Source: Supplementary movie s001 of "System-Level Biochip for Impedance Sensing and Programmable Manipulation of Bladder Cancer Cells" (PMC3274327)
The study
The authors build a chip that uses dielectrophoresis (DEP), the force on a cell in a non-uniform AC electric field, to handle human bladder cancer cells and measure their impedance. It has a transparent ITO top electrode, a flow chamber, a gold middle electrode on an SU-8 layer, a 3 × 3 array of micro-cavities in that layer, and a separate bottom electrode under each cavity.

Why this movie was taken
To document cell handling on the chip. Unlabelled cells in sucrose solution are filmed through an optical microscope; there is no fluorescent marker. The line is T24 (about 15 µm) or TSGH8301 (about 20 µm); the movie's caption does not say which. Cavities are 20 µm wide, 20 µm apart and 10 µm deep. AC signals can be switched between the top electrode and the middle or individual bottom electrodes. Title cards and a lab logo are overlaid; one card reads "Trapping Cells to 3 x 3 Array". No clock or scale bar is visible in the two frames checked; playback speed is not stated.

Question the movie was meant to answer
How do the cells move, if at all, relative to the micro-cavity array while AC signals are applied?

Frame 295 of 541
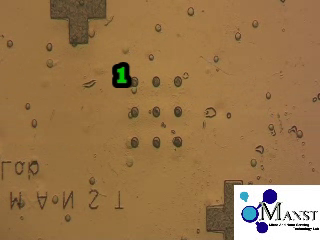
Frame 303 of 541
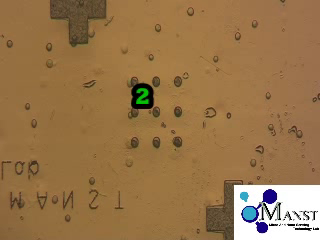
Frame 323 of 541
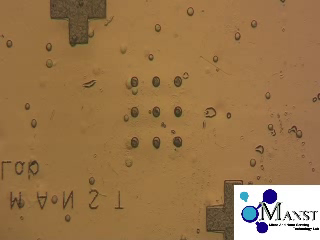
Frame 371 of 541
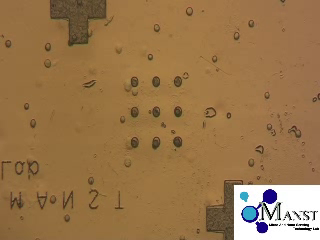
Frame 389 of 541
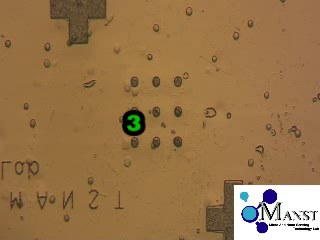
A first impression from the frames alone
Cell at an unaddressed site loosens early, then jumps together with its neighbour's release. Seen: the bottom-middle cell's bulge shifts toward the bottom of its rim from about 303-323, passes the rim by about 345, slides lower-left by 371, and jumps at about 378-382, when the soft bottom-left cell also departs. The '3' marks the bottom-left site at that time, and '4' appears near this cell only later. Free cells show no flow pulse at about 380. Inference: the release field at one electrode spreads to, or weakens the hold at, the next site, so release is only partly selective. A shared holding signal that was lowered or switched off, or lead-line coupling, would look the same. The cavities on the right hold still, so the effect is not uniform over the array.

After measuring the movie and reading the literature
Two cells loosen before or outside their turn
On a chip meant to free trapped cancer cells one at a time, a cell in one pit, and a loose cell beside another, began to slide just after a third cell was thrown out, but the film has no voltage record and cannot say why.

The deciding tests, a switching log and release of one site at a time with voltages recorded, cannot be run on this movie. What follows is what is seen; the cause is inference.

The first reader saw the bottom-middle cell loosen before its turn and then jump with its bottom-left neighbour. The early loosening is real, for one cell in one movie. Its lower edge is still to about 0.01 px from frame 256 to 296, starts down at 311-312, and has moved about 2 µm down and 2.7 µm left before label 3 appears. The middle-left cell had left at 307. On re-checking I found a second case: a soft cell beside the top-left cavity, already creeping earlier, starts downward at 312-313. Free cells show no pulse and the chip does not move.

The joint jump is weak. The bottom-middle cell steps 0.67 px as its neighbour leaves at 378-382, but 7 to 27% of random windows hold as large a step, depending on the span, the encoder refreshes at 382, and frame-by-frame motion of the two correlates at only 0.15. Its clear departure is at 406-410, under label 4.

Over five releases there are 13 pairings of an event with a loose, unaddressed cell: 3 clear responses, 2 ambiguous, 8 none. That speaks against a general spread of the release field. So does the nearer bottom-left cell, which barely responds at 307 while the farther bottom-middle one does, and the bottom-right cell, which ignores every release but its own. I favour a shared change around 307-312, perhaps the common hold being reduced, acting only on poorly seated cells (about 45%). Against it, the bottom-right cell did not move, and no cell but the released one clearly moved at 274. Coupling from the released site (20%), passive creep (18%) and early drive at the cell's own electrode (12%) remain open. The labels are editing marks that lead or lag motion, so they do not settle which site was on.

The paper claims individual release and models one cavity; its Figure 9c-d shows a run in which only the addressed cell moved. The nearest paper opened, PMC6771916, notes that driving one trap alters its neighbour's electrode, but concerns entry. This remains a small engineering caution with no new biology.

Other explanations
1. ML's release field or its lead reaching other sites (the reader's reading), about 20%. FOR: 2 loose cells move just after ML's release; BM steps during BL's. AGAINST: 8 of 13 pairings negative; BL nearer than BM but hardly moves; BR ignores BM's own release one pitch away; the simulated release field is at the driven cavity's edge, though only one cavity was modelled; leads of electrodes 4 and 7 run left, away from cavity 8.
2. Own electrode of BM driven early or leaking, about 12%. FOR: relays are switched individually; labels are not logs. AGAINST: TLa starts at the same moment; BM departs distinctly at 406-410 under label 4.
3. Passive creep or local slow flow with accidental coincidences, about 18%. FOR: TLa and BL were creeping before 274-301; BM moves in many small steps; later motion is downstream. AGAINST: BM was still for 50 frames; first motion is across the flow; no free-cell pulse.
4. Encoder artefact as the whole account, about 5%. Skip-coding and refreshes can shift onset by a few frames and make steps, but not a 2-3 µm displacement; 312 is not a refresh frame.

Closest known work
Nearest opened: PMC6771916 (keyword passages), an nDEP microcage array whose neighbouring traps share electrodes; closing one trap changes the voltage on an adjacent trap's entrance electrode, with the barrier still low enough to admit cells. Same: one trap's drive reaches the next. Different: it concerns entry, shared electrodes, no held cell loosening. PMC7143322 (keyword passages): selective nDEP release with individually addressed electrodes from hydrodynamic traps; no match for neighbour, adjacent or crosstalk. PMC10565505 (keyword passages): insulating layer against interference; no premature release in those passages. PMC4641639: no keyword match. PMC3274327 (opened): the same chip, no neighbour data. Six searches returned no report of a held cell loosening during another site's release. Left as new: only this single instance, without a cause.

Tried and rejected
Chip drift and flow pulse: rejected. First BM centroid contaminated by labels, replaced by edge profiles. BM-BL frame-step correlation 0.15 in 374-408, lower than BM with free cells (0.39), so no support for a shared drive at 379. Distance-graded spread from ML: not supported, because BL is nearer than BM. The right column as proof of locality: weak, since most of those cells never leave; BR is the one useful control. My first draft, in which BM alone loosened and simply crept, was changed after TLa was found to start with it.

